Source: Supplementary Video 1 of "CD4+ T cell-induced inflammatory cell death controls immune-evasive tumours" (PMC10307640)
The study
The authors transfer tumour-antigen-specific CD4+ or CD8+ T cells into mice bearing transplanted HCmel12 melanomas and compare how the cells distribute, move and act in tumours with or without intact interferon signalling and MHC expression.

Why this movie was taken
It shows TRP-1-specific CD4+ T cells in the control tumour (HCmel12 CRISPR-ctrl, gene-editing control with Jak1 intact). Intravital two-photon microscopy in an anaesthetised mouse, at the invasive tumour margin, 5 days after T cell transfer. Left panel: 3D reconstruction with eGFP-expressing CD4+ T cells (green) and tagBFP-expressing tumour cells (blue). Right panel: tracks of the same T cells, green when in the stroma and cyan when inside the tumour, each showing the preceding 7.5 min; the grey semitransparent surface is the tumour outline computed from tagBFP. The printed clock (minutes:seconds) runs from 00:00 to 13:18 over 20 frames, about 42 s apart. Scale bar 100 µm.

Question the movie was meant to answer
How do the transferred CD4+ T cells move at the invasive margin, and does their movement differ between stroma and tumour?

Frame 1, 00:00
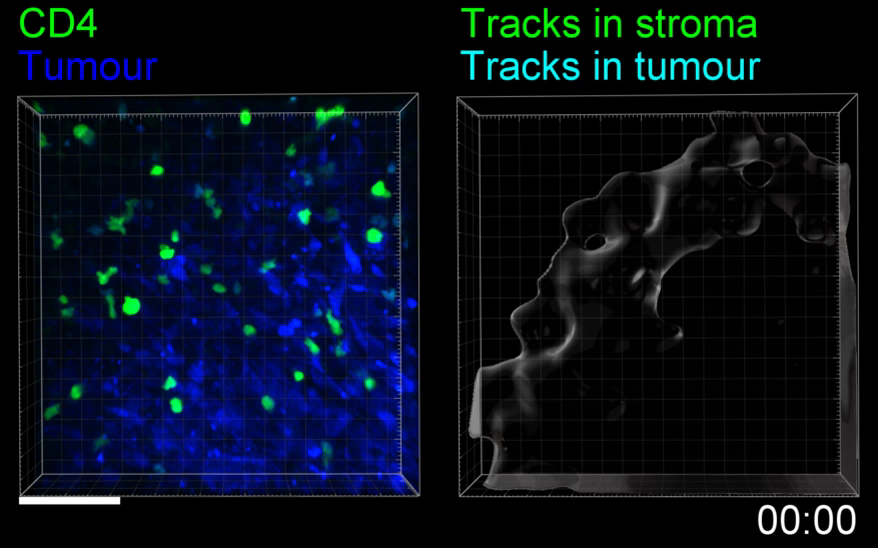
The invasive margin of this melanoma is a border where transferred TRP-1-specific CD4+ T cells meet tumour cells and the antigen-presenting cells of the stroma. Effector T cells leave the blood and crawl by actin-driven, amoeboid movement, scanning surfaces for their peptide on MHC class II. From other work, recognition raises calcium and slows or stops a T cell, so speed and path shape hint at where antigen is being seen. Dendritic cells and macrophages can present TRP-1 taken up from tumour cells. Melanoma cells themselves often show MHC II only after IFN-γ signals through Jak1, which is intact here. The unlabelled presenting cells cannot be seen, so the experiment asks whether T cells crawl differently in the two compartments.

Five days after transfer, the T cells have already reached both. Several dozen eGFP-positive cells are scattered through the tagBFP-poor stroma and among the tumour cells, some of which are spindle-shaped. Many T cells are compact and round, while others are stretched, including a group deep among the tumour cells, which suggests a mix of slow or arrested and crawling cells. Shape alone cannot prove this, and no tracks have accumulated yet. Projected depth also makes some overlaps ambiguous.

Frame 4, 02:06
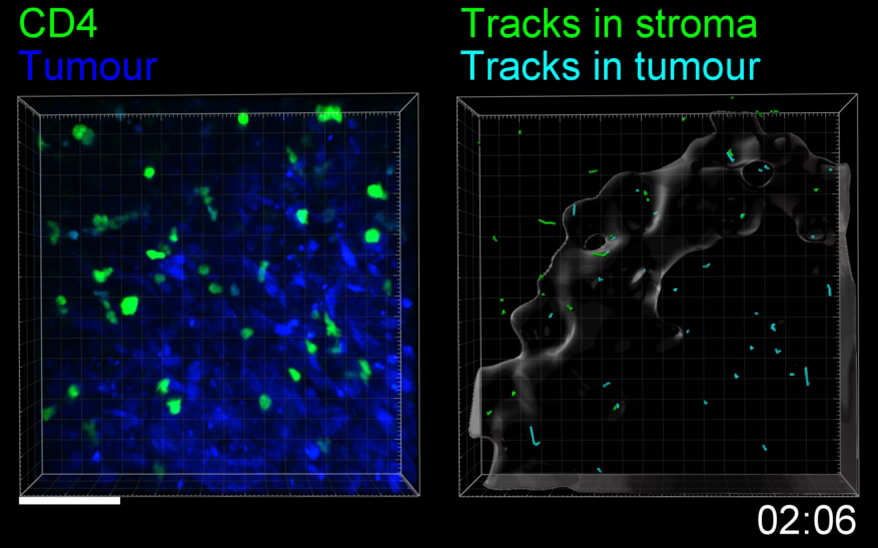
Most T cells in both compartments hold nearly the same place over these two minutes while a minority crawl. In stroma and tumour alike, most tracks are dots or short dashes of a few micrometres, and the longest reach about 15-20 µm, or roughly 8 µm/min. The whole tissue, tumour cells included, slides only about 3 µm in this time, so drift does not explain the longer paths.

Shape does not map simply onto travel, which weakens my earlier reading: the stretched group deep in the tumour has hardly moved, whereas an initially compact T cell among the tumour cells elongated and produced one of the longest tracks. At the margin, a T cell stretches as it advances, fitting actin-driven extension at its front. Another T cell among tumour cells bends and then straightens with little travel, probably probing or squeezing past neighbours.

The stationary cells may be held by antigen contacts, but confinement or adhesion could do the same. These short tracks do not yet separate stroma from tumour.

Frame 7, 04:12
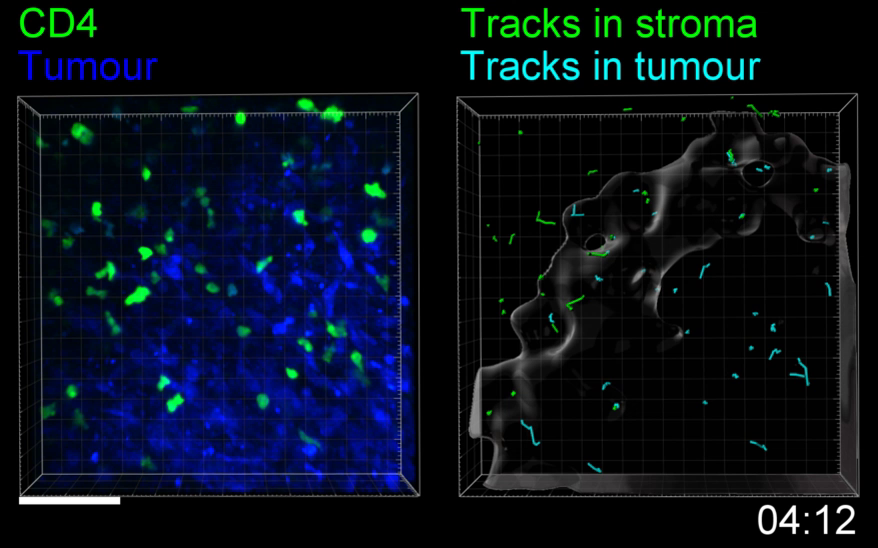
The crawling minority of T cells now moves in bouts rather than steadily, and in both compartments. A large compact cell at the margin stretched and then shifted roughly 15 µm along the tumour border, which suggests it polarised before it travelled. Beside it, a slender T cell whose first track points lay inside the tumour outline slid about 10 µm along the edge and is now scored as stroma, so crossings can run outward too, although a cell so close to the border may be scored either way. In the outer stroma, a stretched cell turned sharply and became compact, while another pulled away from its neighbours. Sharp turns like these suggest local searching, perhaps because matrix and packed cells redirect a motile front.

Among tumour cells, several tracks that were dots or short dashes have lengthened to about 15 µm, and the longest spans roughly 25-30 µm. A T cell there that had been advancing up to 8 µm between frames nearly stopped, as a brief antigen contact or an obstacle could cause. One member of the deep stretched group has also moved, so my earlier description of that group as nearly stationary no longer holds for all of it. Many round cells in both compartments stay put, and no clear stroma-tumour difference has emerged.

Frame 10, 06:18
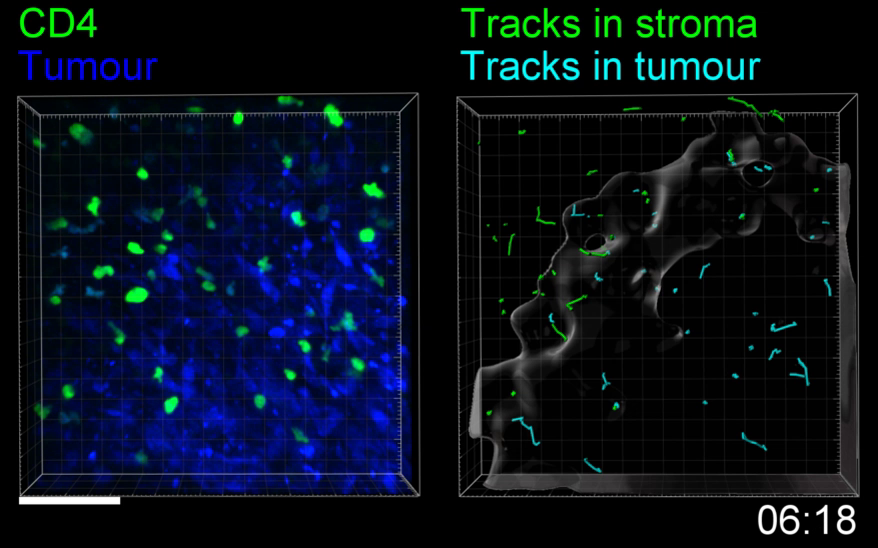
The crawling T cells keep moving in bursts, now clearly on both sides of the margin, while most others stay in place. One member of the deep group among the tumour cells advanced about 20 µm early in the interval and then slowed, whereas the large margin cell that had been crawling stopped and rounded up. This supports stop-and-go movement rather than two fixed classes of cells.

Beside the tumour edge, a stretched T cell moved its body about 15 µm along the border, leaving a thin tail. That fits a polarised cell whose actin-driven front leads while myosin contraction probably pulls in the rear. In the upper stroma another cell crawled roughly 20 µm, and among tumour cells one T cell drew away from its neighbour.

The pauses could be antigen contacts, but presenting cells and calcium are unseen, so physical obstruction remains possible. Tumour cells do not block crawling outright, and no stroma-tumour speed difference is yet evident.

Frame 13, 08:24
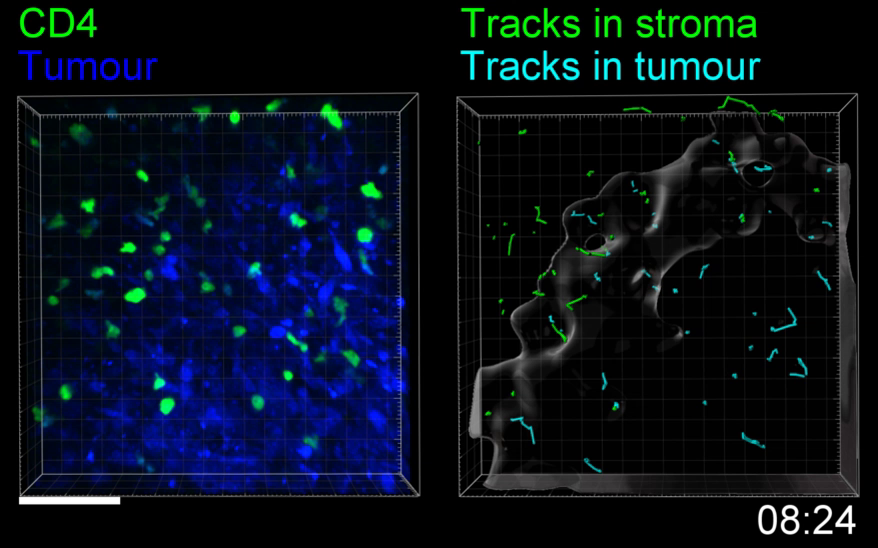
A few T cells started new crawling steps on both sides of the margin while most stayed in place. In the outer stroma, one cell crawled about 15 µm and bent its path. Among the tumour cells, a member of the deep group turned sharply and covered a similar distance. Nearby, a compact T cell roughly doubled its length to more than 25 µm and narrowed at its waist, extending its leading end toward a rounded tumour cell while its rear stayed where it was. That is probably an actin-driven front pushing through a tight gap between tumour cells.

At the tumour edge, the stretched cell shortened and its body slid back about 7 µm along its own path, toward its thin process. I called that process a trailing tail. It may have become a new front, or the cell may simply have lost grip and recoiled toward an anchored rear; so short a step back cannot tell a change of polarity from a slip.

Tracks now span their full 7.5 min window, so the many remaining dots mark arrest lasting minutes. That fits sustained contacts with antigen-presenting cells, though adhesion or confinement remains possible. Arrested and crawling cells still occur in both compartments, with no obvious difference in speed.

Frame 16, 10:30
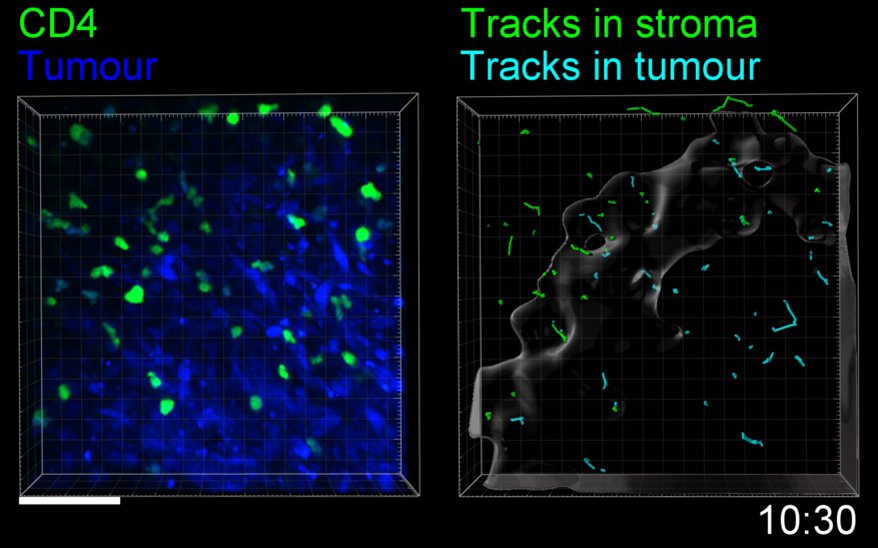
The T cells' crawling bouts are now ending more often than they begin, especially among the tumour cells, although a few cells still travel. Several tracks in the tumour have shortened as older steps leave the 7.5 min window without being replaced, so those cells have slowed or stopped.

In the deep group, the T cell that had stretched toward a rounded tumour cell kept its leading end in place, drew its rear up behind it and became compact against that tumour cell, about 15 µm from where it set out. Its extension was therefore the first half of a complete amoeboid step: the front pushes through, then myosin contraction probably pulls the rest of the cell after it. The plotted tracks start afresh here and so miss this step. Contact with antigen could hold it there, but no synapse or calcium signal is visible. A neighbour became forked with little travel, as if testing competing routes or surfaces.

In the stroma, one cell crawled on about 10 µm, and near the upper margin another elongated and pulled away from an almost stationary partner. The edge cell that had slid back is stretching along the tumour border again, reaching almost 30 µm. The large margin cell remains parked, so arrest and crawling still coexist on both sides.

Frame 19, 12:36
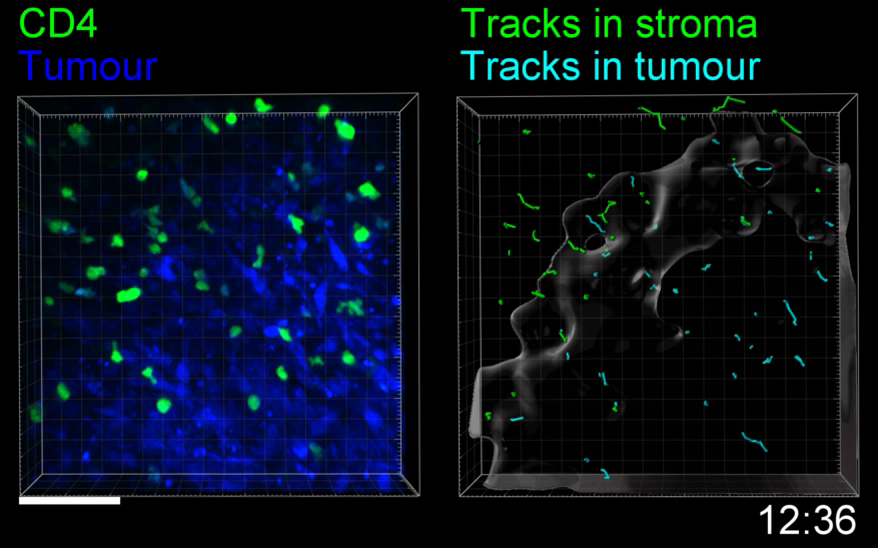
The T cells in the stroma and at the margin keep crawling, while those among the tumour cells go on slowing. The tumour tracks shorten further, as little new path replaces what leaves the 7.5 min window, whereas the stromal tracks hold their total length. Antigen contacts inside the tumour could do this, but with so few cells it may be chance.

The edge cell moved its body another 20 µm along the border in its original direction, trailing a thin tail from the side it came from, so its backward slide was only a brief interruption. From 11:54 its newest track points lie inside the computed tumour outline, so it is probably entering. In the stroma, one cell crawled on about 12 µm, another near the upper margin turned sharply, and a stretched cell shortened as it joined a small cluster. The large margin cell, which I had called parked, stretched from about 20 to 26 µm but moved its centre less than 5 µm, so it is probing on the spot.

Among tumour cells, one T cell swung its long axis by about a right angle while advancing about 8 µm, so crawling there has not ceased. The T cell beside the rounded tumour cell stayed in place, fitting a sustained contact but not proving antigen recognition.

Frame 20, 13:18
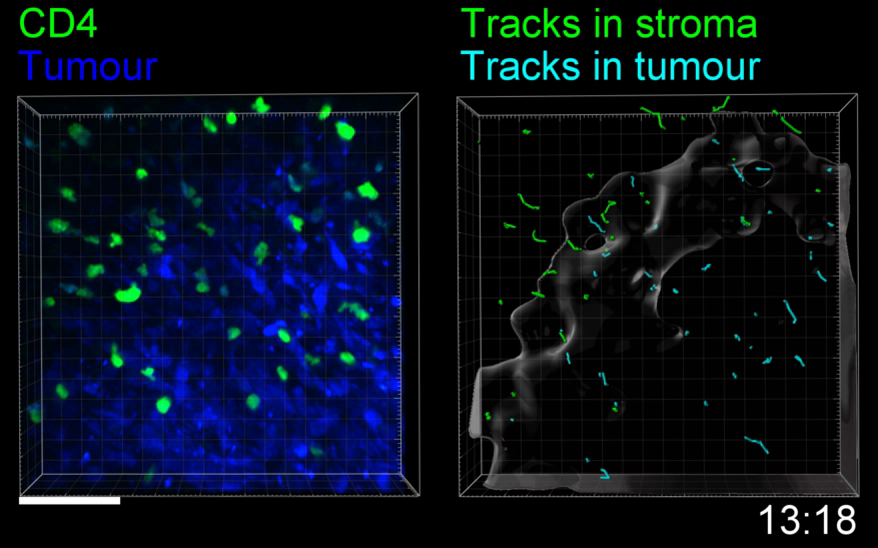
The T cells mostly reshape on the spot over these last 42 seconds, with only a few taking short steps. The large margin cell curves into a crescent and pushes out a blunt process with almost no travel, probably actin-driven probing. The edge cell moves its body about 3 µm further with its tail still trailing, and its track now runs a little further inside the computed tumour outline. This strengthens the case for entry, though it is only just across. A forked cell nearby draws in much of its thin process.

Among tumour cells, the T cell that had swung its axis gathers most of its body into its leading end and moves about 6 µm, one of the largest steps of the interval. A ragged member of the deep group collects a compact body at one end of a stretched form, suggesting renewed polarity. Two round cells there and the T cell beside the rounded tumour cell hold their places, consistent with lasting contacts but also with confinement.

Overall, a motile minority crawls in bouts while most cells dwell, in stroma and tumour alike. The two compartments look alike for the first seven minutes. Later the tumour tracks shorten while the stromal ones do not, a hint of slowing inside the tumour that one field cannot confirm; the presenting cells remain unidentified.

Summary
At this invasive margin, transferred CD4+ T cells crawl by amoeboid movement, probably searching for TRP-1 peptide on MHC class II. At 00:00 they already occupied stroma and tumour. By 04:12 a minority crawled in bouts while most stayed within a few micrometres. When tracks spanned a full 7.5 min (08:24), many were still dots, showing arrest lasting minutes. From about 09:00 the tumour tracks shortened and kept shortening to the end, while stromal tracks held their total length. The large margin cell crawled until about 05:00, then stayed within a few micrometres while changing shape. An edge cell slid back briefly, resumed its course and probably entered the tumour.

The whole tissue slides steadily by about 14 µm over the movie; the tracks are corrected for it. Antigen contact, adhesion or confinement could explain arrest, and T cells can also pause spontaneously, with calcium signals but no antigen [PMC5747518]. The presenting cells were unseen here. In the study's companion movie, example CD4+ T cells stay beside CD11c+ cells in control tumours, whereas the two tracked in a Trp1-knockout tumour wander farther, which favours antigen contact.

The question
The movie answers this partly. CD4+ T cells move intermittently and locally at the margin: most dwell, while some make steps of roughly 10-25 µm with turns, pauses and changes of shape. At 07:00 about a third of tracks exceed 10 µm in both compartments. At 13:18 the share is 9 of 26 in stroma and 8 of 33 in tumour, and the tumour tracks add little new path in the last minutes. This is a hint of late slowing in the tumour; the numbers are too small to establish it, and overlapping or restarted tracks blur the counts. The same comparison does separate the compartments in the companion movie of CD8+ T cells in a control tumour, where tumour tracks are clearly shorter, so a contrast of that size is absent here. One short field, sampled every 42 s, needs 3D track measurements and replicate mice. It also cannot show whether MHC II or interferon signalling controls the behaviour.

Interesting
1. An edge T cell starts inside the computed outline, is scored as stroma from 04:12, slides back about 7 µm by 08:24, then resumes its original direction and is scored as tumour from 11:54. This could be local guidance or random searching, with the slip a brief reversal of polarity or a loss of grip. I am fairly confident of the path, moderately of true entry, and unsure of any reversal. Faster imaging with an F-actin reporter, with and without chemokine-receptor blockade, could test it.

2. A deep T cell stretches through a narrow waist toward a rounded tumour cell (08:24), draws up its rear, and stays beside that cell (10:30-13:18). It may be recognising antigen there or on a hidden presenting cell, or be confined. The step and the proximity are clear; recognition is uncertain. Calcium reporters, labelled myeloid cells and MHC II-deficient tumours could separate these.

3. The margin cell is unusually large and goes from crawling to reshaping in place. It could be an activated blast, a cell preparing to divide, or two overlapping cells. I saw no division and have low confidence in any identity. High-resolution stacks with nuclear and cell-cycle reporters would tell.

